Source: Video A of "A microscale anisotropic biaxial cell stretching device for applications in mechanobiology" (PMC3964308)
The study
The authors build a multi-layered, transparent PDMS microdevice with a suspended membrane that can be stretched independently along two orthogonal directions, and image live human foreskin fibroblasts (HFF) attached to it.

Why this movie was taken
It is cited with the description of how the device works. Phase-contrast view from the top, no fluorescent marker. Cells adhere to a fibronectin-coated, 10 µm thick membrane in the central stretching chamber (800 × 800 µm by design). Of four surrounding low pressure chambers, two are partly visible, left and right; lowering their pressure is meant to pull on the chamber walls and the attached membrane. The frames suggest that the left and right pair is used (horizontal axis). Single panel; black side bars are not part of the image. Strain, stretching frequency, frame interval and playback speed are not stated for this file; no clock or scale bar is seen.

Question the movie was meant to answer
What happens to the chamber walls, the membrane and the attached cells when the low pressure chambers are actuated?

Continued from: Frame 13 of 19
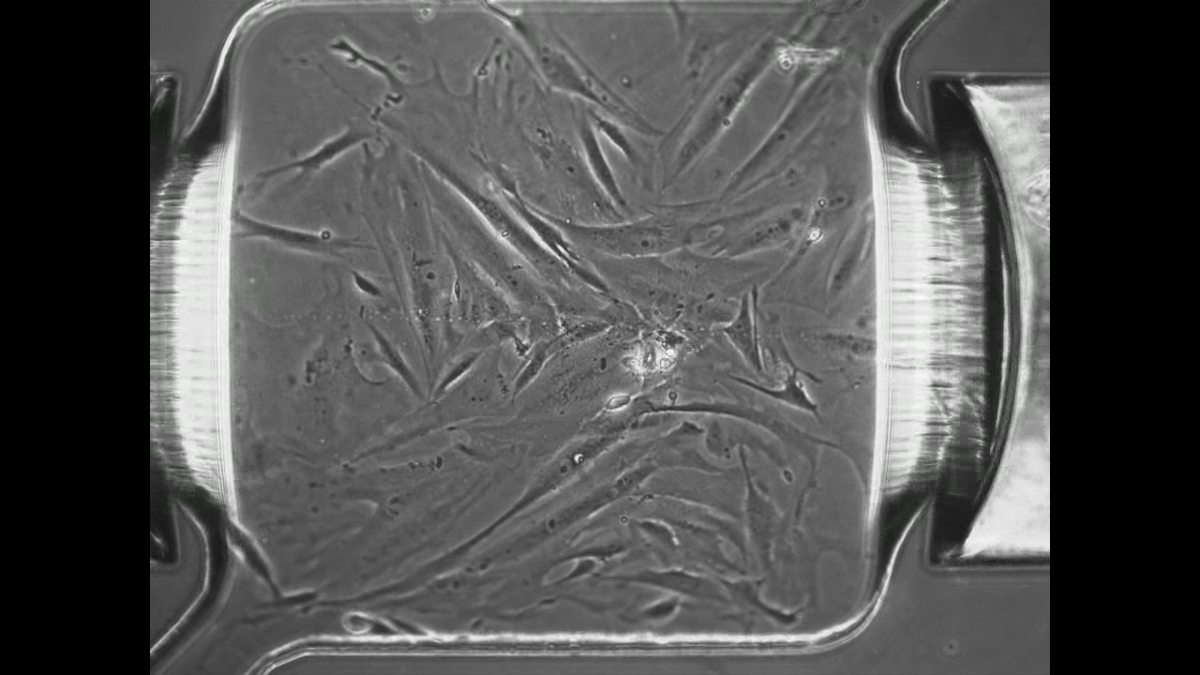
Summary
Fibroblasts adhere to an elastic membrane that probably loads them through integrins and stress fibres. At frame 1 the walls are nearly straight. Through frame 10 the walls bow outward and the membrane lengthens between them. At mid-height it is stretched by about 6% at frame 4, 14% at frame 8 and 18% at frame 10, the greatest stretch seen. Some frames repeat the one before (2, 7, 12 and 17), so the loading consists of seven steps of about 2–3% each, slightly smaller toward the end. From frame 11 the movie returns through the same states, and by frame 19 walls and cells are back where they began. Real times are unknown.

Cells move in proportion to distance from the still point near mid-chamber, and those near corners move less. The local stretch at peak ranges from about 20% near mid-height to 8% near the lower margin. The membrane also narrows across the axis, by nearly 6% at mid-height and about 4% over its full height, so transverse compression is roughly a quarter to a third of the stretch. Spread cells show no obvious detachment, rounding or retraction, so adhesions probably hold. Cell displacement looks passive, and active remodelling is not detected.

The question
The movie answers this clearly for the mechanics of loading and partly for the cells. Both side walls bow toward their pressure chambers, the membrane stretches mainly wall to wall, and attached cells follow (frames 1, 4, 8 and 10). Strain is uneven, greatest at mid-height. Only this pair of chambers appears to be driven; in the companion movie of the same cells the perpendicular walls bow instead, the membrane lengthens by about 16% in that direction and narrows by about 5% along this one. Pressure is inferred in both.

Recovery is weaker evidence than it looks. Each return frame coincides with a loading frame to within measurement error (frames 9 and 11, 8 and 13, 1 and 19), and the companion movie mirrors itself in the same way, even repeating small irregular drifts. The return is therefore probably the loading images played backwards. Elastic recoil of this device is plausible but is not independently shown, nor is survival of adhesions through unloading. Phase contrast cannot show adhesion slippage or stress-fibre load, and cells hidden beneath the wall edges cannot be judged.

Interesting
1. Through seven loading steps, cell landmarks largely follow one smooth deformation, and no cell visibly lags behind its neighbours. This suggests firm coupling to the membrane. I am fairly confident about positions, less about adhesions, since the return probably adds no new images. Tracking fluorescent membrane beads and paxillin through time-stamped load and unload cycles would test for slip and hysteresis.

2. Diagonal fibroblasts near the centre tilt about 5° toward the stretch axis by frame 10, as the deforming membrane does. This is probably passive. Because the membrane also narrows, lines at roughly 60° to the stretch axis should keep their length at mid-height. In other work, fibroblasts under slow cyclic stretch for hours reoriented toward the zero-strain direction, set by how much the membrane narrows (PMC3241701). I am moderately confident that this device would offer such a direction. Hours of cyclic stretch, with and without Rho-kinase inhibition, would separate passive tilt from active response.

3. Many cells already lie along diagonals converging on the dense centre in frame 1. Earlier stretch, membrane tension or contraction by the central cells could contribute, but chance seeding is possible. My confidence is low. Comparing never-stretched chambers, and releasing contractility with blebbistatin while tracking beads, would test this.

